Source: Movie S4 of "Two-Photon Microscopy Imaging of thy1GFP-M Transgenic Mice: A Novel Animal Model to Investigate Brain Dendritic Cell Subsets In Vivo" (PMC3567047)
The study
Thy1 GFP-M mice are engineered to express green fluorescent protein (GFP) in about 10% of neurons. The authors use two-photon microscopy in living adult mice to look at the brain surface for GFP-positive cells that are not neurons, and use antibody staining of sections and flow cytometry to ask what such cells are.

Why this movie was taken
It is the control for surgery. Most imaging was done through an open-skull window, which might cause inflammation; here the bone was only thinned and not removed. Green is GFP, in non-neuronal cells. Red is blood vasculature, labelled by intravenous tetramethyl rhodamine dextran. Single panel; each frame is a maximum intensity projection of optical sections 2.5 µm apart; stated image depth 73 µm from the dura. The printed clock runs from 0 to about 20 min 49 s over 30 frames (about 43 s apart if evenly spaced). Scale bar 50 µm. A colour bar labelled "Time" sits at bottom right.

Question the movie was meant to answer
How do the GFP-positive cells behave over time, in shape and position, when seen through a thinned skull, and how does this compare with the open-skull window?

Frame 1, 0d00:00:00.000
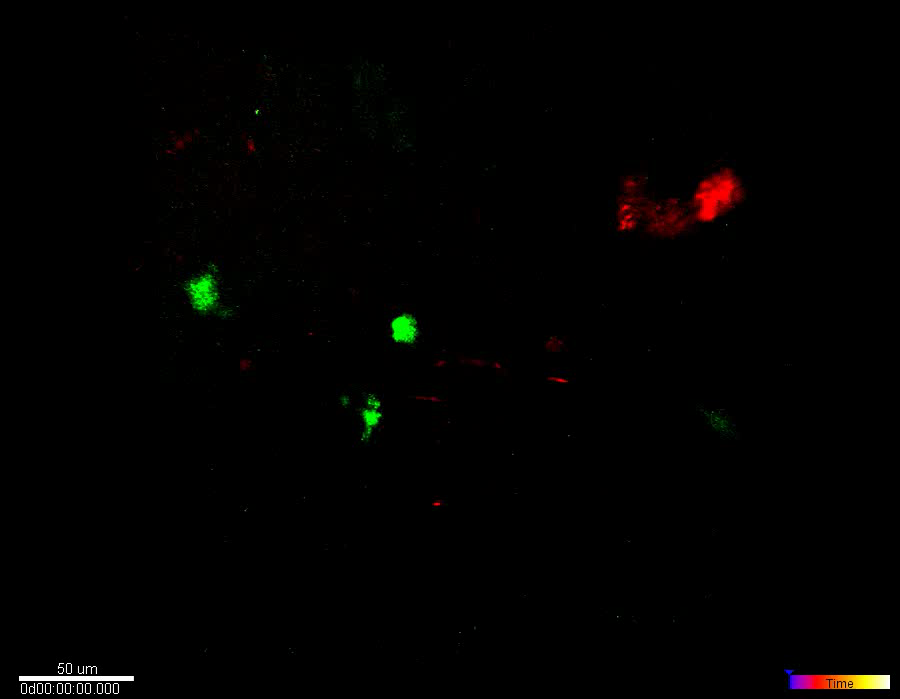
This is the surface of a living adult mouse brain under intact, thinned bone, where meninges and vessels overlie the outermost cortex. In thy1 GFP-M mice the transgene marks a sparse subset of neurons, but the GFP-positive cells here are compact, with no dendrites or axons in view. At roughly 10–20 µm across they could be immune cells. Thy1 is itself a T-cell surface protein in mice, while meningeal macrophages or other myeloid cells are also possible; shape alone cannot decide. In other work, immune cells patrol the meninges by extending actin-driven protrusions and pulling the body along, and injury can recruit or activate them. With the skull unopened, the movie asks whether such behaviour occurs without that surgical stimulus.

At time zero, four cells stand out and already differ in shape. One is bright and nearly round, about 11 µm wide; below it, another has a small body with lobes extending from opposite sides and a separate faint spot beside it, perhaps part of the same cell. A third is broad and ragged, and a fourth is dim, probably deeper. Dextran fills one large vessel segment and a few short, thin stretches, probably small vessels. No GFP cell overlaps this labelled plasma, suggesting they lie outside vessels, although vessel labelling is patchy. Motility cannot yet be judged.

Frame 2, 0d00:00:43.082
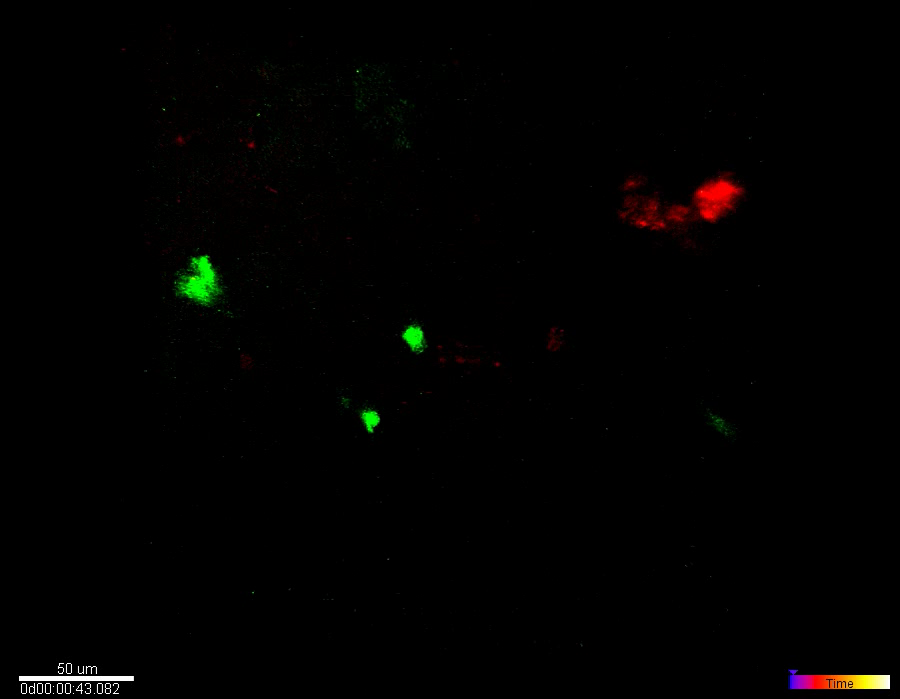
At least one GFP-positive cell appears to be crawling through this tissue under the unopened skull. In 43 s the round cell shifts about 6 µm, roughly half its width, and becomes slightly tapered toward its direction of travel, while the large vessel, the dim cell and the faint spot stay within about 1–2 µm. Tissue drift therefore does not easily explain the step. Its speed, near 8 µm/min, is in the range of crawling lymphocytes in other tissues and much faster than resting microglial bodies move, but one step cannot identify the cell.

The ragged cell brightens, broadens and forms a blunt lobe as its centre shifts about 5 µm, probably protrusion driven by actin, although movement into better focus could contribute. The cell with opposed lobes becomes compact around a nearly stationary body: it may have retracted them, or pulsation may have distorted the earlier scan. The faint spot persists separately, weakening the suggestion that it belongs to that cell.

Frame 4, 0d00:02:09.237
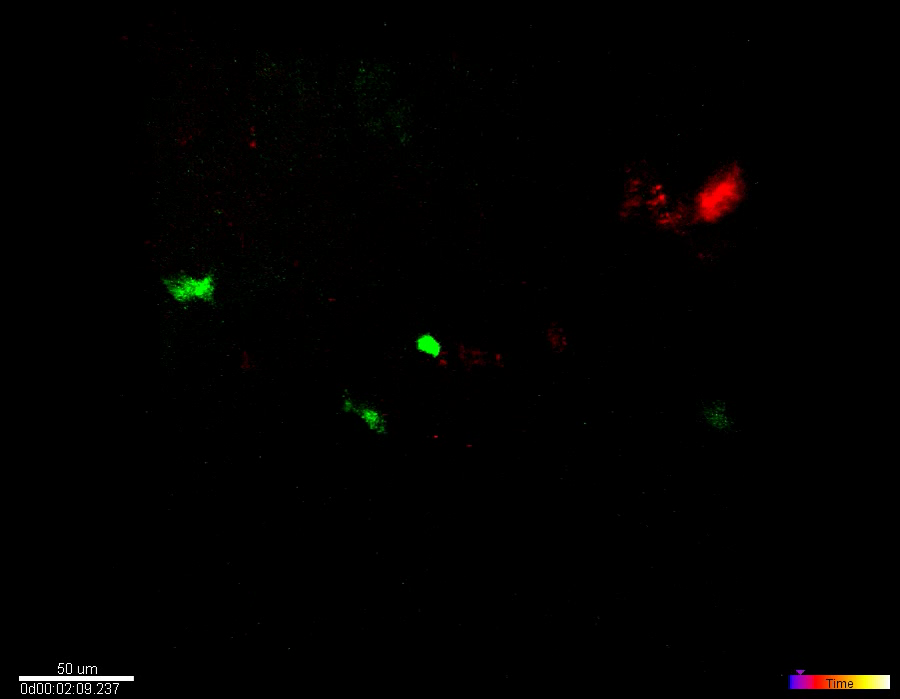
The round cell keeps crawling the same way, alternately stretching and pulling itself together as amoeboid immune cells do elsewhere. It elongated to about 15 µm with a dimmer extension behind its bright body, then was compact again further along; actomyosin contraction probably drew the rear in. Its net step is about 7 µm in 86 s, near 5 µm/min and slower than before, and brings it beside a short dextran-labelled stretch, probably a small vessel. Contact or attraction cannot be inferred.

The ragged cell remodels more than it travels. Its lobe split into two prongs, which then largely shortened as the cell spread sideways to about 23 µm and its centre shifted roughly 5 µm, perhaps sampling its surroundings.

The body of the lower cell stays put, but faint GFP now bridges it to the neighbouring spot. This revives the idea, which I discounted earlier, that the spot belongs to a thin process; an overlapping neighbour remains possible. The dextran-filled vessel barely moves, so these behaviours are largely independent of tissue drift and occur without skull removal.

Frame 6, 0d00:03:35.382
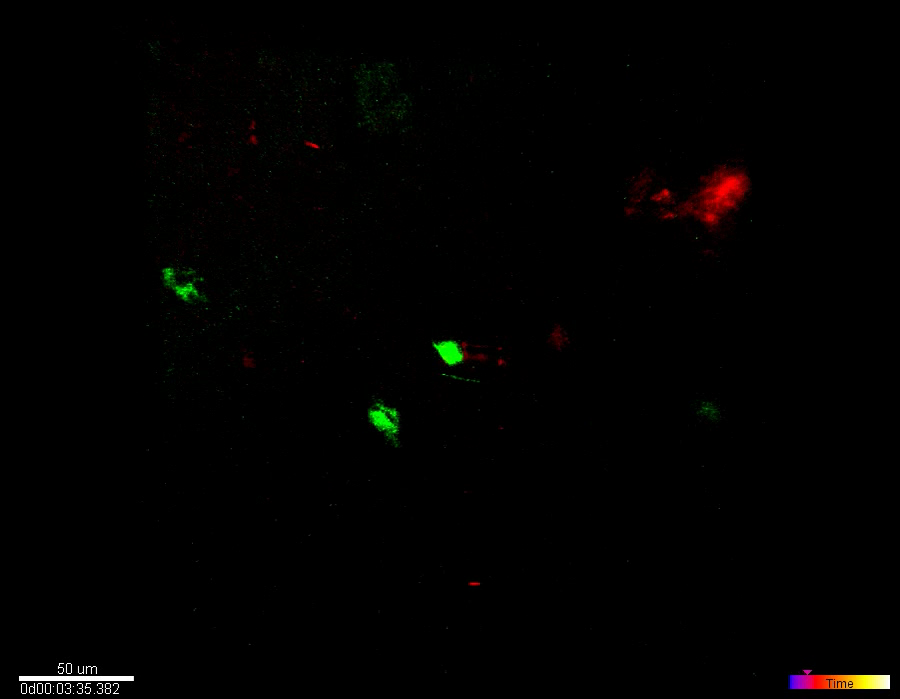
The round cell keeps crawling and now reaches the edge of the short dextran-labelled stretch. It first lengthens to about 18 µm, then gathers into a teardrop with a narrow point at its rear, like the trailing tail of a crawling leukocyte. Actin probably pushes the front while myosin draws in the back. It covers about 10 µm in 86 s, near 7 µm/min, while the vessels show no matching shift. Whether it touches the vessel wall is unclear in a projection.

The lower cell also begins to move: its body brightens and shifts about 5 µm away from the faint spot, which no longer stands apart. Retraction of a process would fit, although focus may contribute. Both it and the ragged cell now curve around dark gaps, perhaps spaces between folded protrusions, but some dextran flecks are doubled by about 5 µm in this scan, so pulsation of the brain may have split the outlines. The ragged cell dims and narrows, with little net travel. The dim cell shifts about 5 µm without clearly fading while the dextran patches stay within about 2 µm, so slow crawling is likely.

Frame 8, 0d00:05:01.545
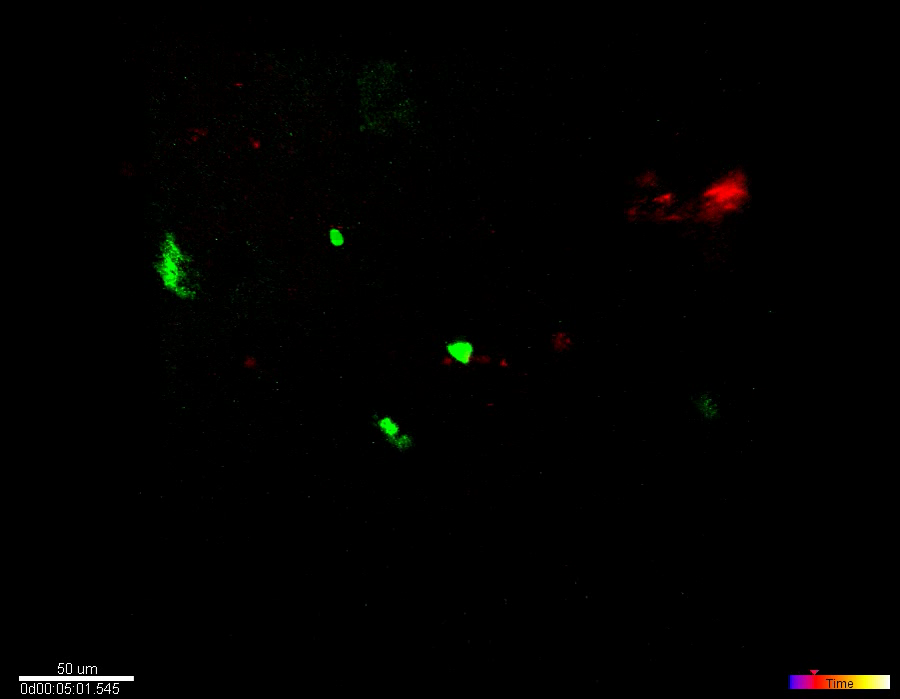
A compact GFP-positive cell, about 6 × 7 µm, has appeared between the ragged and round cells, where none was visible 43 s earlier. Faint dextran flecks touch its edge but were not there before, so they mark no established vessel. It may be a circulating cell arrested in a small vessel, and its sharp outline suggests it was nearly still while scanned. It could equally have crawled in from another depth, or been carried in cerebrospinal fluid: in a model of multiple sclerosis, weakly attached T cells are flushed off the leptomeninges by that flow (PMC5116921). One frame cannot separate these.

The round cell slows to about 3 µm/min. A dim lobe stood out sideways from its path by about 6 µm, then was gone within 43 s while the body advanced slightly. Nearby dextran flecks doubled in the same direction by about 5 µm in that scan, so pulsation explains the lobe at least as well as a failed exploratory protrusion. Dextran now flanks the cell on both sides, so it lies along or over the small vessel; my initial impression of no overlap with plasma no longer holds.

The lower cell closes its gap and shifts about 5 µm, then pauses with a dim lobe ahead. The ragged cell brightens and spreads to about 28 µm, its centre moving roughly 9 µm. The large vessel and dim cell barely move.

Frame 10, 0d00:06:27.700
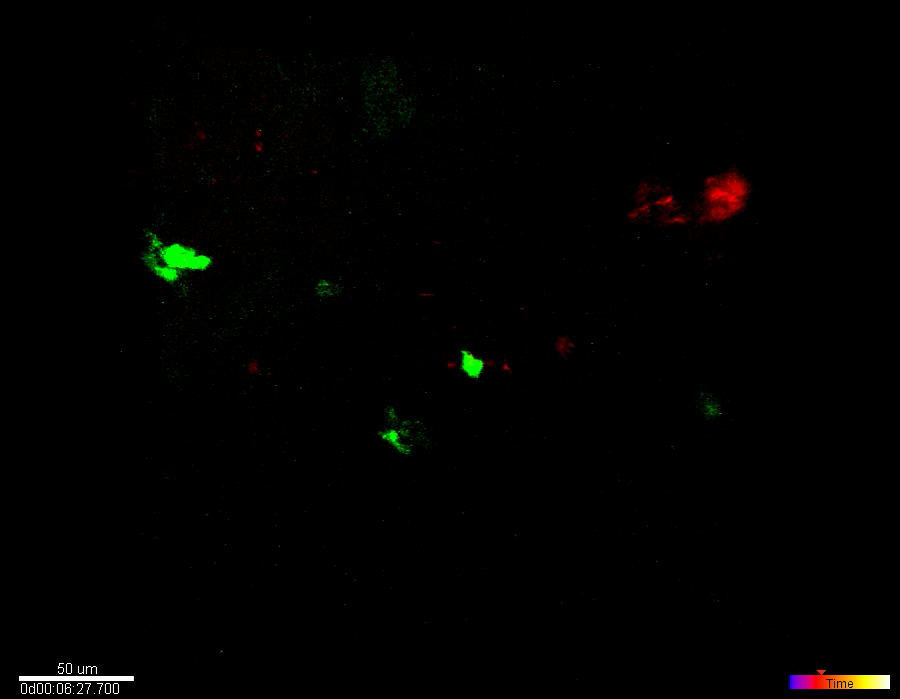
The GFP-positive cells keep remodelling under thinned bone, each in its own way. The round cell stretches to about 12 µm across the line of dextran flecks, then shortens with a small tail, having advanced about 8 µm. Roughly 2 µm of this matches drift of the nearby flecks, so it crawls near 4 µm/min. It now lies squarely on the small vessel; whether over, under or inside it is unresolved.

The newcomer is gone within 43 s. Such a brief stay fits a cell that paused in a vessel and was released, though transport in cerebrospinal fluid or a change of depth would also fit. A faint spot then appears about 22 µm away and cannot be linked to it.

The ragged cell turns three-cornered, then gathers a dense body about 20 µm long with a blunt front, leaving dim arms around a gap. Cytoplasm probably flowed into a new protrusion, but a second, overlapping cell is possible.

The lower cell draws out into a thin strand, then branches into several arms with little net travel, consistent with probing. The large vessel and dim cell stay put.

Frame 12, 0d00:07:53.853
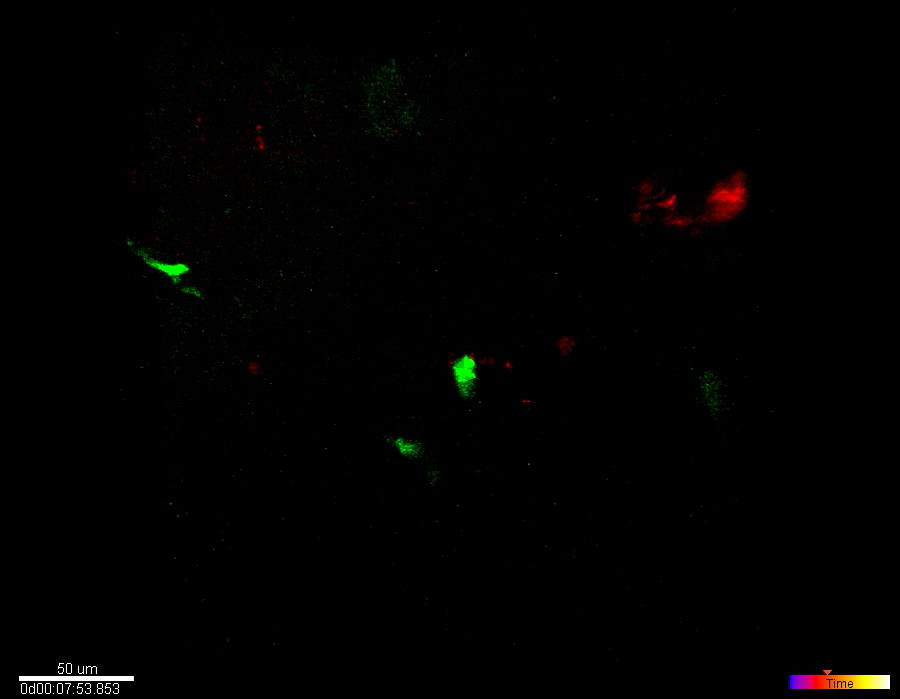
The round cell moves off the small vessel to one side, so the line of dextran flecks was no lasting barrier or trap. It first shifts about 5 µm and tapers toward the vessel, then lengthens to about 18 µm: its brighter end still touches the flecks while a broad, dim lobe reaches away. Actin is probably pushing that lobe out while the rear lags. Nearby dextran moves only about 1 µm and is not doubled. Crossing over or under the vessel now seems simpler than crawling inside it, though exit through the wall cannot be excluded.

The ragged cell pulls back its blunt front by about 10 µm and collapses into a slender streak with a long tail and a faint side fragment. Retraction of the protrusion is likely, with some cytoplasm perhaps leaving the imaged depth.

The lower cell extends a faint thread, then gathers into a dimmer body about 7 µm along that direction; a faint spot remains ahead. Its probing has become movement. The dim cell also lengthens, to about 20 µm. It does so along the same axis and in the same scan as the round cell, so brief tissue motion at their depth could contribute, and its signal is too weak to show that it is crawling.

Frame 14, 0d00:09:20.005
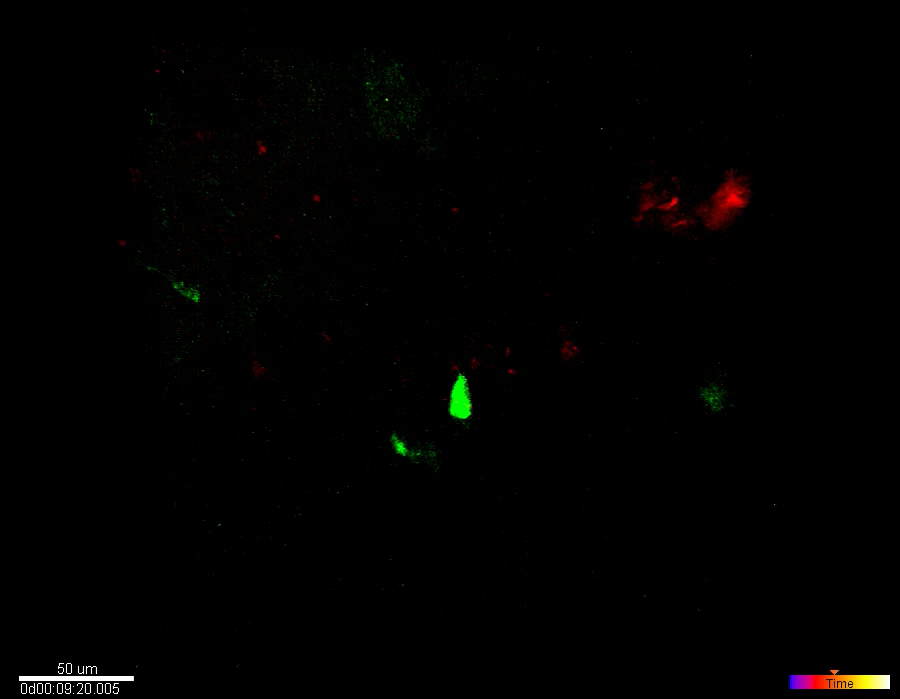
The round cell pulls clear of the small vessel and crawls on. In the first 43 s its body gathers into the lobe it had reached out, carrying its centre about 10 µm; then the centre nearly stops while the cell lengthens to about 20 µm, with a blunt front and a tapered rear pointing back at the vessel. The taper may be residual adhesion, but the dextran flecks are doubled by as much as 8 µm toward the same side in these scans, so pulsation of the brain probably adds much of that length. The front is the safer guide: it gains about 10 µm in 86 s, and after about 2 µm of drift the cell crawls near 6–7 µm/min.

The ragged cell's bright body breaks into a dim, patchy line, leaving a weak body where the side fragment lay, plus a fine thread. Cytoplasm may have flowed there, or the main body, possibly a second cell, left the imaged depth.

The lower cell stalls, so my "movement" was premature: its body stays nearly put while a dim arm bends toward the faint spot, again suggesting the spot is its own process. The dim cell shortens to about 10 µm, consistent with slow remodelling or with the end of a brief distortion.

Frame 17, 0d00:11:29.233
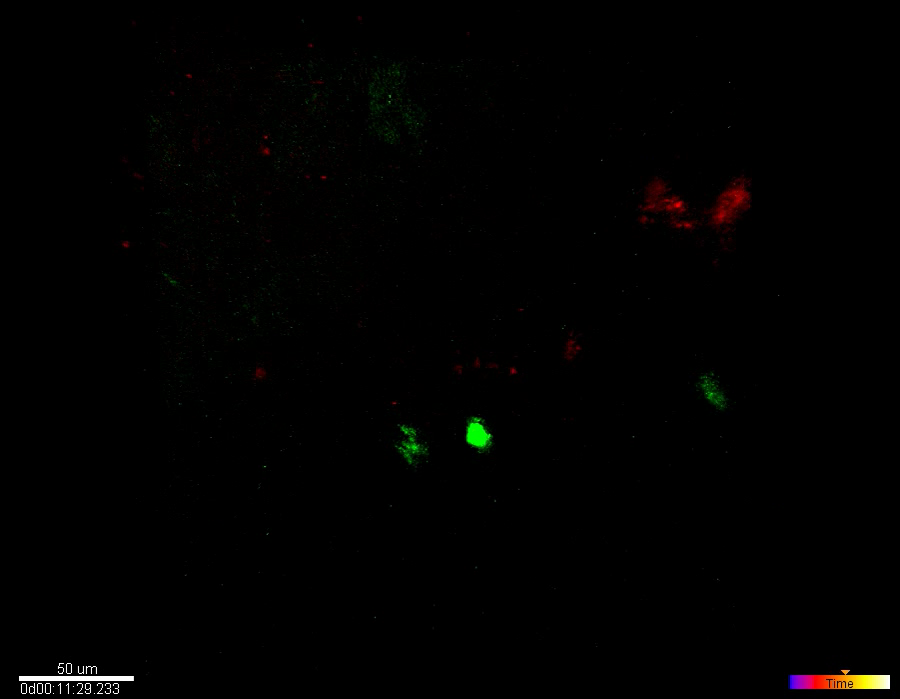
The round cell leaves the small vessel behind, covering about 17 µm in 129 s, near 7 µm/min, while the dextran flecks drift only about 1 µm. Its largest change came first: the tapered rear came in by about 11 µm while the front gained about 5 µm, making it compact. Myosin contraction releasing a last adhesion could do this, but the dextran flecks lost their doubling in the same scan, so much of the apparent rear retraction is probably recovery from pulsation. It then slowed and turned slightly, trailing a dim cap, perhaps a thin rear lobe. Continued crawling makes prolonged vessel attachment unlikely.

The lower cell draws its bent arm into its body, which shifts about 5 µm that way and spreads into a patchy, lobed shape about 17 µm long. The neighbouring spot is no longer distinct, fitting a process of this cell.

The ragged cell fades to fragments, then a faint thread. The round cell stays bright, so departure from the imaged depth is likelier than bleaching, and I now doubt that its cytoplasm simply moved into the side fragment. The dim cell lengthens again to about 18 µm with little travel.

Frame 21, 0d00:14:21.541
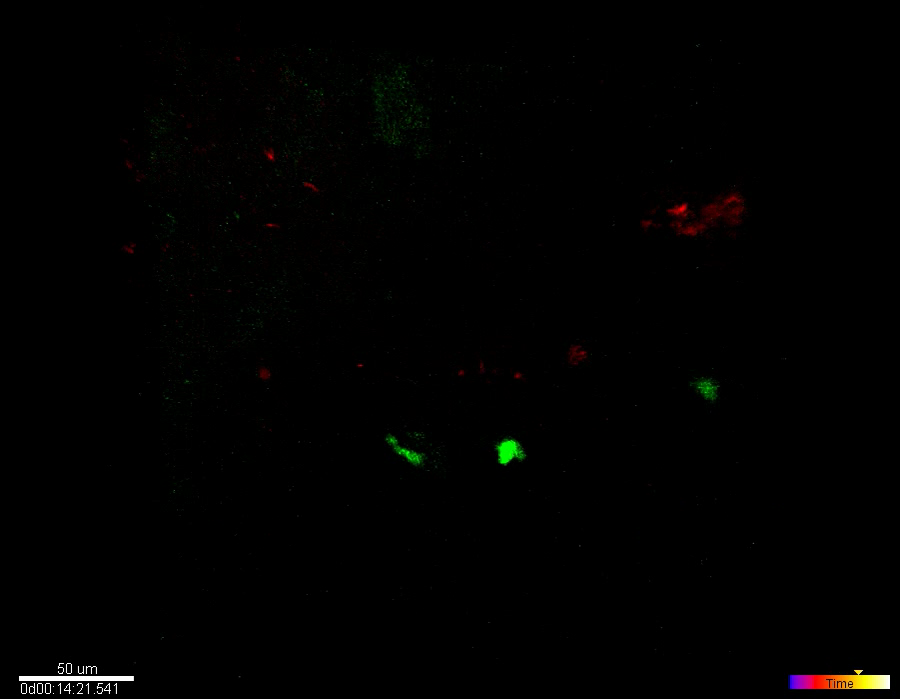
The round cell keeps crawling after it clears the small vessel, but slows and turns, running more nearly alongside the vessel than away from it. It covers about 16 µm in 172 s; nearby dextran flecks drift about 3 µm the same way, leaving a true speed near 4.5 µm/min. It stays compact through two steps, appears stretched to about 19 µm with a dim lobe on its vessel side in one scan, then is compact again with a small new bulge at its side.

The dim cell stretches to about 20 µm in that same scan, along the same axis, and a stationary dextran patch doubles by about 6–8 µm likewise. Pulsation therefore explains this shared stretch better than protrusion and recoil in both cells. The bulge, seen without such doubling, is more likely the round cell's own.

The lower cell turns from a patchy, lobed shape into a slender strand about 19 µm long with a faint fringe, its body barely travelling. It is probably still probing locally. The large vessel's dextran dims and changes pattern, suggesting a slight depth shift. The ragged cell does not recognisably return.

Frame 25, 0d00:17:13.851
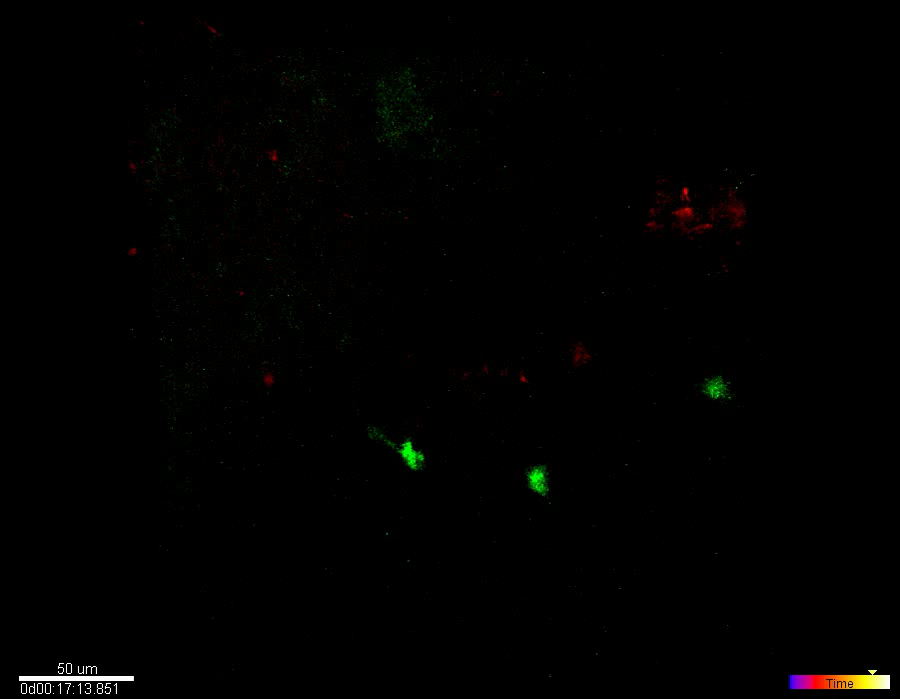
The round cell turns away from the small vessel again, moving about 17 µm in 172 s. Roughly 2–3 µm of this matches drift of the dextran flecks, so it crawls near 5 µm/min. It advances in small steps while appearing to stretch to about 21 µm, then its rear comes in by about 10 µm as the front gains only about 3 µm. Slow extension and quick rear retraction would fit, but dextran patches are doubled along the same axis by up to about 8 µm around these scans, so pulsation may account for much of both. Net travel is the firm result. It ends compact and dimmer, perhaps sinking toward the edge of the imaged depth; the large vessel has dimmed as well, so the imaged depth itself may be shifting.

The lower cell gathers its strand into a brighter body, about 13 µm long, that barely travels. From it a thin thread reaches a faint knob about 19 µm away, farther out than the strand's former end. This visible link strengthens the view that nearby faint spots can be tips of its own processes, and suggests probing from an anchored body.

The dim cell stays compact, moving scarcely more than the tissue.

